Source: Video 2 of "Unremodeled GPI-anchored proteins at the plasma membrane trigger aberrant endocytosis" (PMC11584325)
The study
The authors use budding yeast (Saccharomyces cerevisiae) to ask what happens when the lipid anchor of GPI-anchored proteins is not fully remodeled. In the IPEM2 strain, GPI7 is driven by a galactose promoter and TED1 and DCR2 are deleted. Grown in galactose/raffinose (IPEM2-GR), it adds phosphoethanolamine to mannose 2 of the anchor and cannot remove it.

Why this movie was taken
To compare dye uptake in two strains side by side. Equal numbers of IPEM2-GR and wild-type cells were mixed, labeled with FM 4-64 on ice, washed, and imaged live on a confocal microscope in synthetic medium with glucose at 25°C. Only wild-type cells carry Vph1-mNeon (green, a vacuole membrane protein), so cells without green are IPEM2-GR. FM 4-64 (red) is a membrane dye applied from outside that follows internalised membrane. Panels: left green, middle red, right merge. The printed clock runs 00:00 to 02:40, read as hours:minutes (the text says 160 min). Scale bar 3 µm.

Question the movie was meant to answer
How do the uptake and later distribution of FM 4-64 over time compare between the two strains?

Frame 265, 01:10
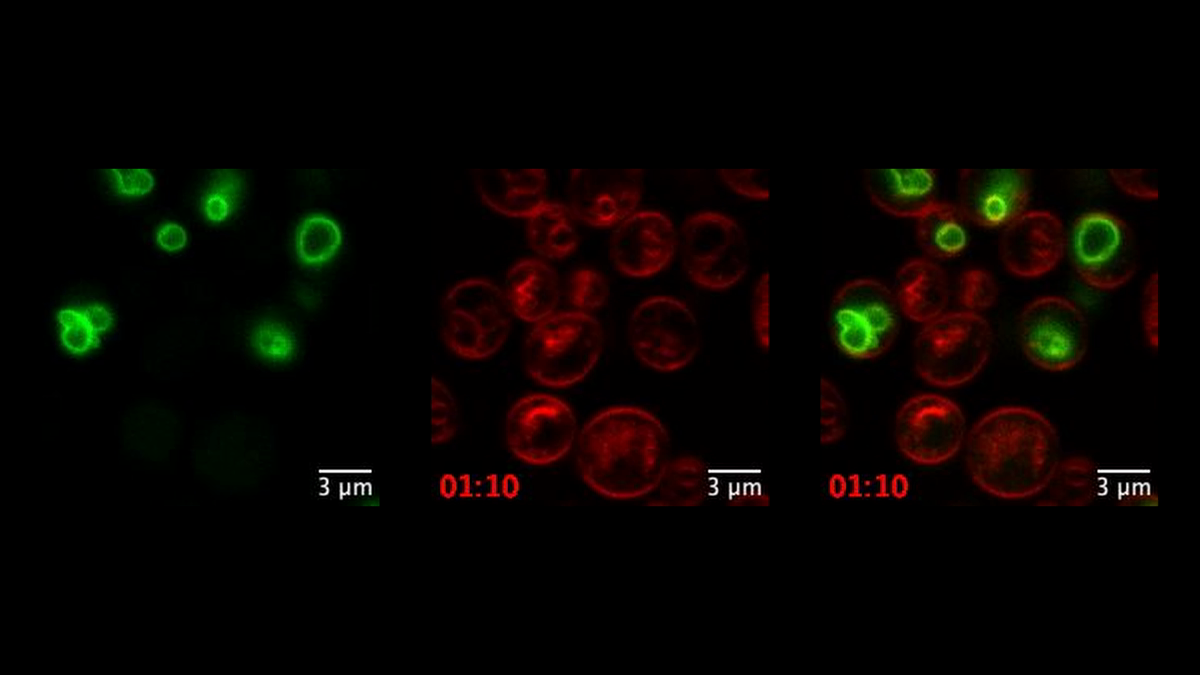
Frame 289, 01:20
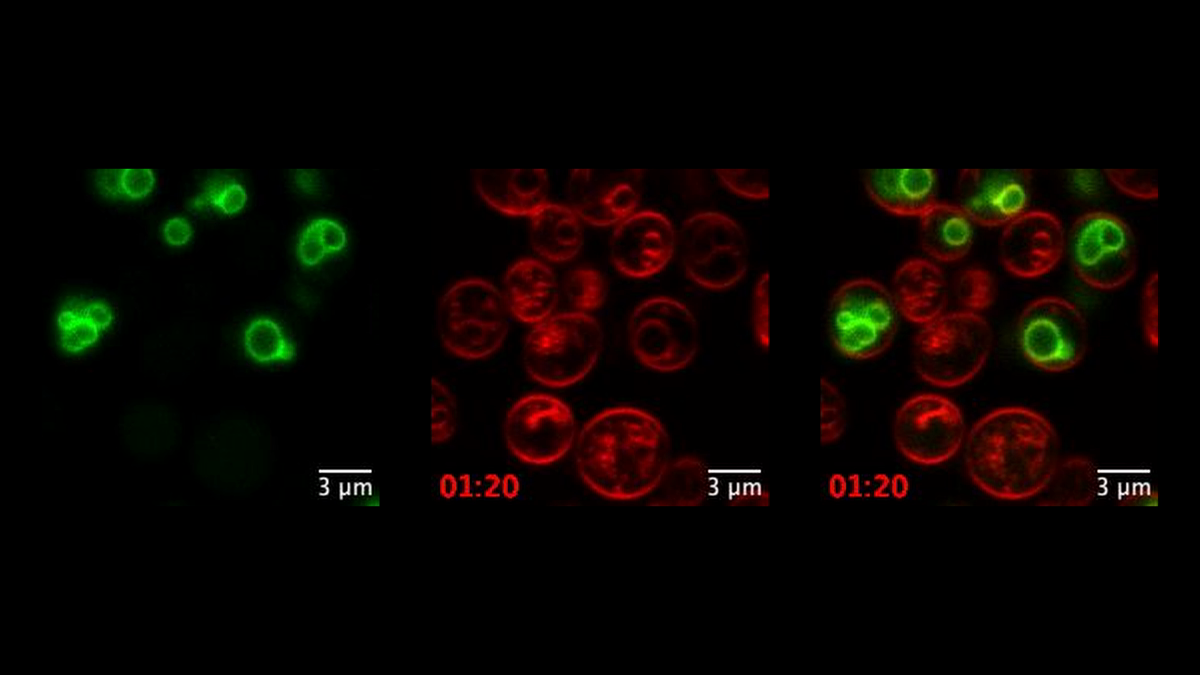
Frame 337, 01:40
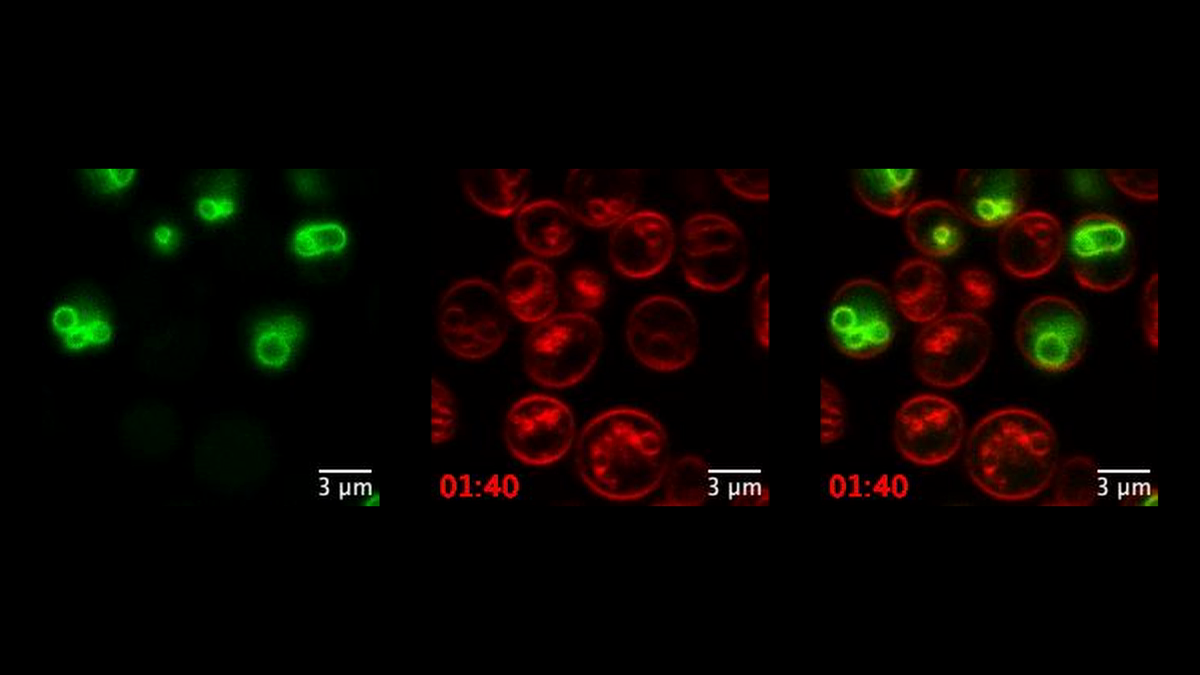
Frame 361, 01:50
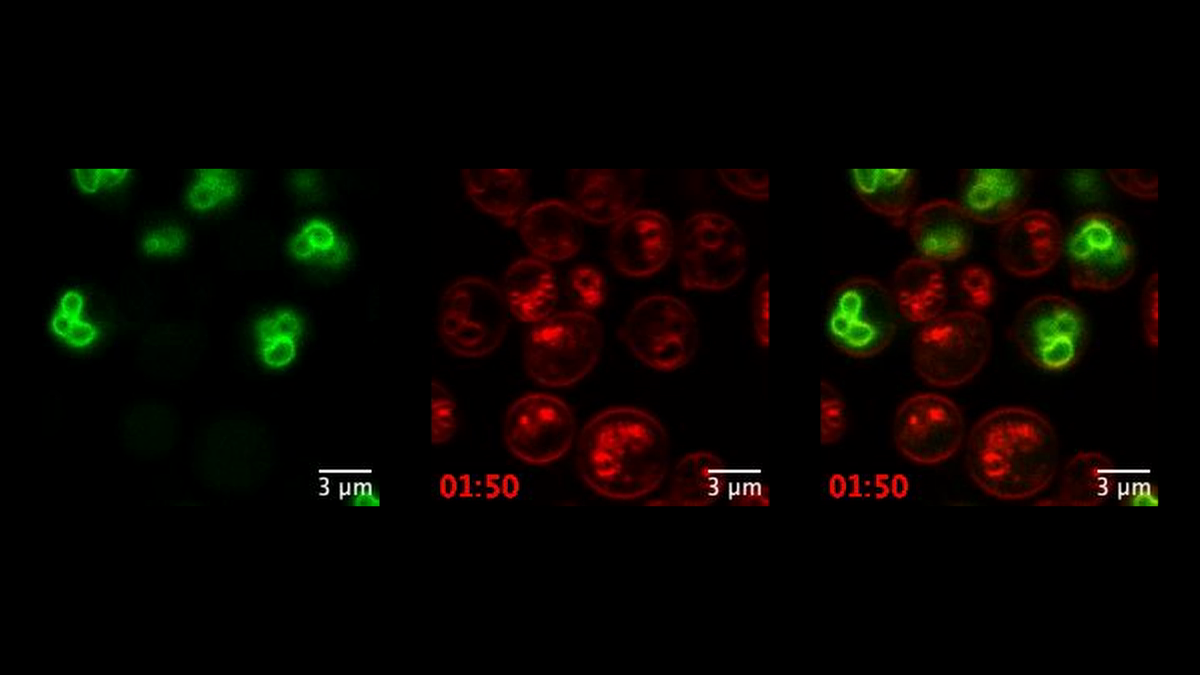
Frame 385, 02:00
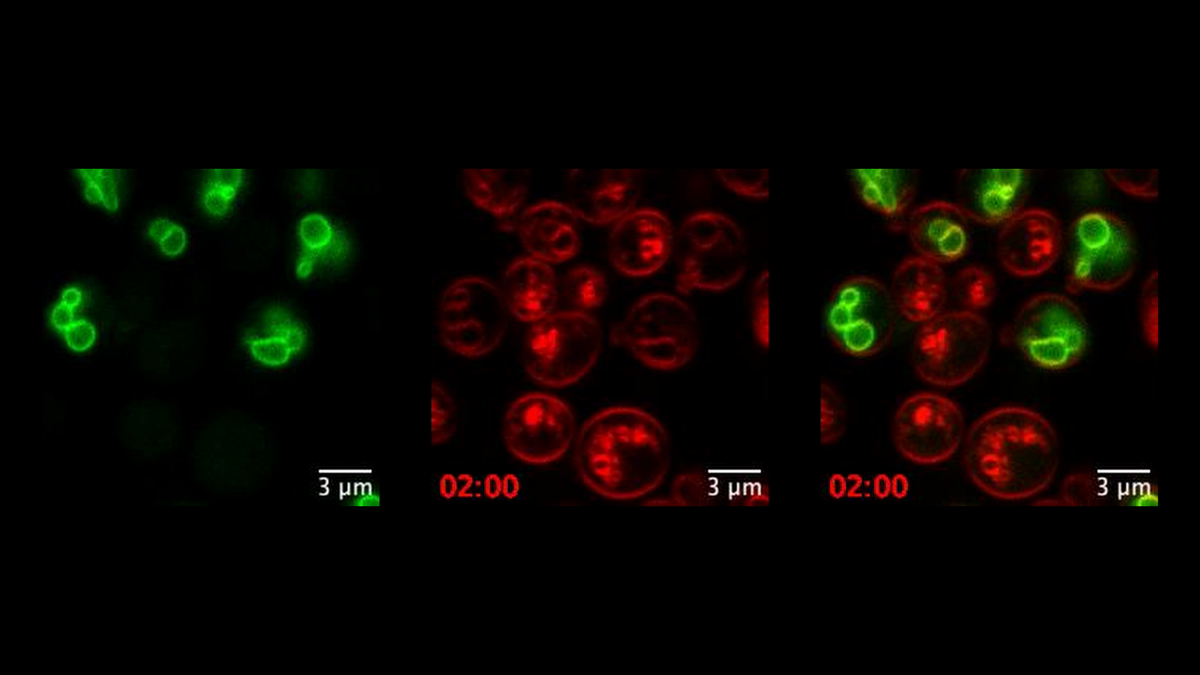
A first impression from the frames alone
Wild-type dye goes missing: rims lose more dye than in IPEM2-GR, yet wild-type interiors stay dim. Seen: by 02:40 the measured wild-type rims keep 30-43% of early brightness and IPEM2-GR rims 47-59%, but wild-type vacuole rings stay thin and faint while IPEM2-GR interiors become about five times brighter. The roughly 1.8-fold higher starting load does not account for a five-fold interior difference if uptake and fate were otherwise alike. Known: some yeast endocytic membrane recycles to the surface, and FM 4-64 at the surface can slowly leave it. Inference: the strains may differ less in uptake than in export or retention. Wild-type cells may return dye to the surface and lose it to the medium or to growing buds, while IPEM2-GR keeps dye in a compartment it cannot leave. Brighter fluorescence in a different lipid environment, or simple crowding of membrane in one plane, could mimic retention.

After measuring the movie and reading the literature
Wild-type dye "loss" is mostly a plane shift
In this one field, four of five mutant yeast cells end much brighter inside than three of three wild-type cells, as the authors report, but the apparent disappearance of dye from wild-type cells happens in one ten-minute step that looks largely like a shift of the imaged plane, and export of dye was not shown.

The reader proposed that wild-type yeast lose FM 4-64 which the GPI-anchor mutant IPEM2-GR keeps. What is missing comes first: no z-stack over time, efflux measurement or bleaching control exists for this movie, so whole-cell dye cannot be measured. Everything below is one plane, one field, three wild-type and five mutant cells.

Seen: wild-type rims end at 0.35-0.38 of early brightness (3 of 3) and mutant rims at 0.39-0.49 (5 of 5). Interiors become three- to six-fold brighter in 4 of 5 mutant cells and stay dim in 3 of 3 wild-type cells. The fifth mutant cell brightens, then fades.

The timing argues against a steady export. Wild-type totals are 0.89-1.00 of their start at 120 minutes and 0.54-0.69 at 130, in 3 of 3 cells. In that step rims dim in 8 of 8 cells, wild-type green dims in 3 of 3, one green-free cell halves, and the wild-type rim outline contracts by about 6% in 3 of 3. A plane moved away from the cell equator gives this. By 160 minutes vacuole brightness is back in 2 of 3 wild-type cells, and buds of 2 of 3 hold roughly 14-19% of the mother's early in-plane signal.

Several measurements speak against this reading. Four of five mutant interiors do not fall in the step. Image sharpness does not fall. Rim dips at 70 and 110 minutes recover by the next image; this one does not. W3 never recovers, and summed wild-type interiors recover fully in only 1 of 3. A mutant excess of 1.17-1.30 is present by 20-60 minutes, and weighted wild-type totals are 0.87-1.00 at 80-100 minutes against 1.12-1.28 in the mutant. I therefore put the plane-shift reading at 60%.

Untested: why mutant interiors survive the shift. Tall clusters of small vacuoles, as in Video 1, would do it. Rims and interiors of three mutant cells exceed their start together at 30 minutes; retained dye cannot do that, while brighter dye or focus could.

The source paper reports the brighter mutant vacuoles, suggests altered dye fluorescence and says the cause is not obvious. Figure 2F is this field; Figures 2B and 2C repeat the contrast in other preparations. It also shows growth arrest and Snc1p rerouting, which keep retention conceivable. The nearest direct test, FM 4-64 efflux in recycling mutants (PMC9491851), has not been found for this strain. Dye export is left as an untested idea, not a finding.

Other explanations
Export by WT with retention in IPEM2 (the reader's inference), about 15%. For: early IPEM2/WT excess, incomplete WT recovery, FM4-64 recycling is real in yeast (PMC9491851), Snc1p is rerouted to the vacuole in IPEM2-GR (source). Against: WT totals are 0.89-1.00 of early at 120 min in 3 of 3; the fall is one step shared by all rims; retention cannot raise rim and interior together, yet I1, I2 and I4 rims reach 1.2-1.3 at 30 min as their interiors rise.

Brighter dye in abnormal membrane (authors' suggestion), about 40% as a contributor to the mutant gain. For: rims and interiors rise together in 3 of 5 mutant cells; the source measures more disordered membrane. Against: no direct test; W3 rim also rises to 1.18 at 30 min.

Dilution by growth, about 60% as a contributor. For: 2 of 3 WT bud and the buds hold dye; the source says growth of IPEM2-GR arrests. Against: the buds hold only about 14-19% in plane; W1 shows no measured bud.

Transfer of dye into mutant cells, about 10%. For: totals exceed their start. Against: no transfer seen.

Bleaching or gain change alone, about 5%. Against: 4 of 5 mutant interiors keep their brightness in the step.

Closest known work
Nearest: PMC11584325 (source, opened): same cells, same brighter mutant interiors; it suggests altered dye fluorescence and does not discuss WT loss. What is left as new is only the untested idea that the strains differ in dye export.
PMC9491851 (opened in part): FM4-64 efflux after an 8-min load in WT, rcy1Δ and ist1Δ. Same idea of dye recycling; differs in using a direct efflux readout, a short pulse and no GPI-anchor mutant.
PMC7860119 (opened in part): raffinose-treated cells bind less FM4-64, possibly from altered lipids; same caution on loading, different condition.
PMC7465790 (opened in part): review, FM4-64 at the TGN and Rcy1; background.
PMC4363822 (not opened, listing only): recycling defects in flippase mutants.
My searches found no FM4-64 efflux or retention test in a GPI-anchor remodeling mutant.

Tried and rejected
The first ellipse fit collapsed onto bright mutant interiors after 130 min; refitted with constrained shape. One script returned no output and is not used. Gamma 0.7-1.5 leaves the final I1-4 v WT contrast. Depth weighting at 25-60 px: late I1-4 totals range 0.77-1.27, so conservation in the mutant cannot be settled; late WT stays at 0.48-0.64 at every depth. A sharpness test for defocus came out negative at 130 min, so I now say plane shift and not blur. Fixed windows on partial edge cells gave mixed recovery, with cells entering and leaving the plane; the lower-right window is contaminated by the white scale label. None is used. V1 shows almost no rim, so it cannot calibrate slice fraction.

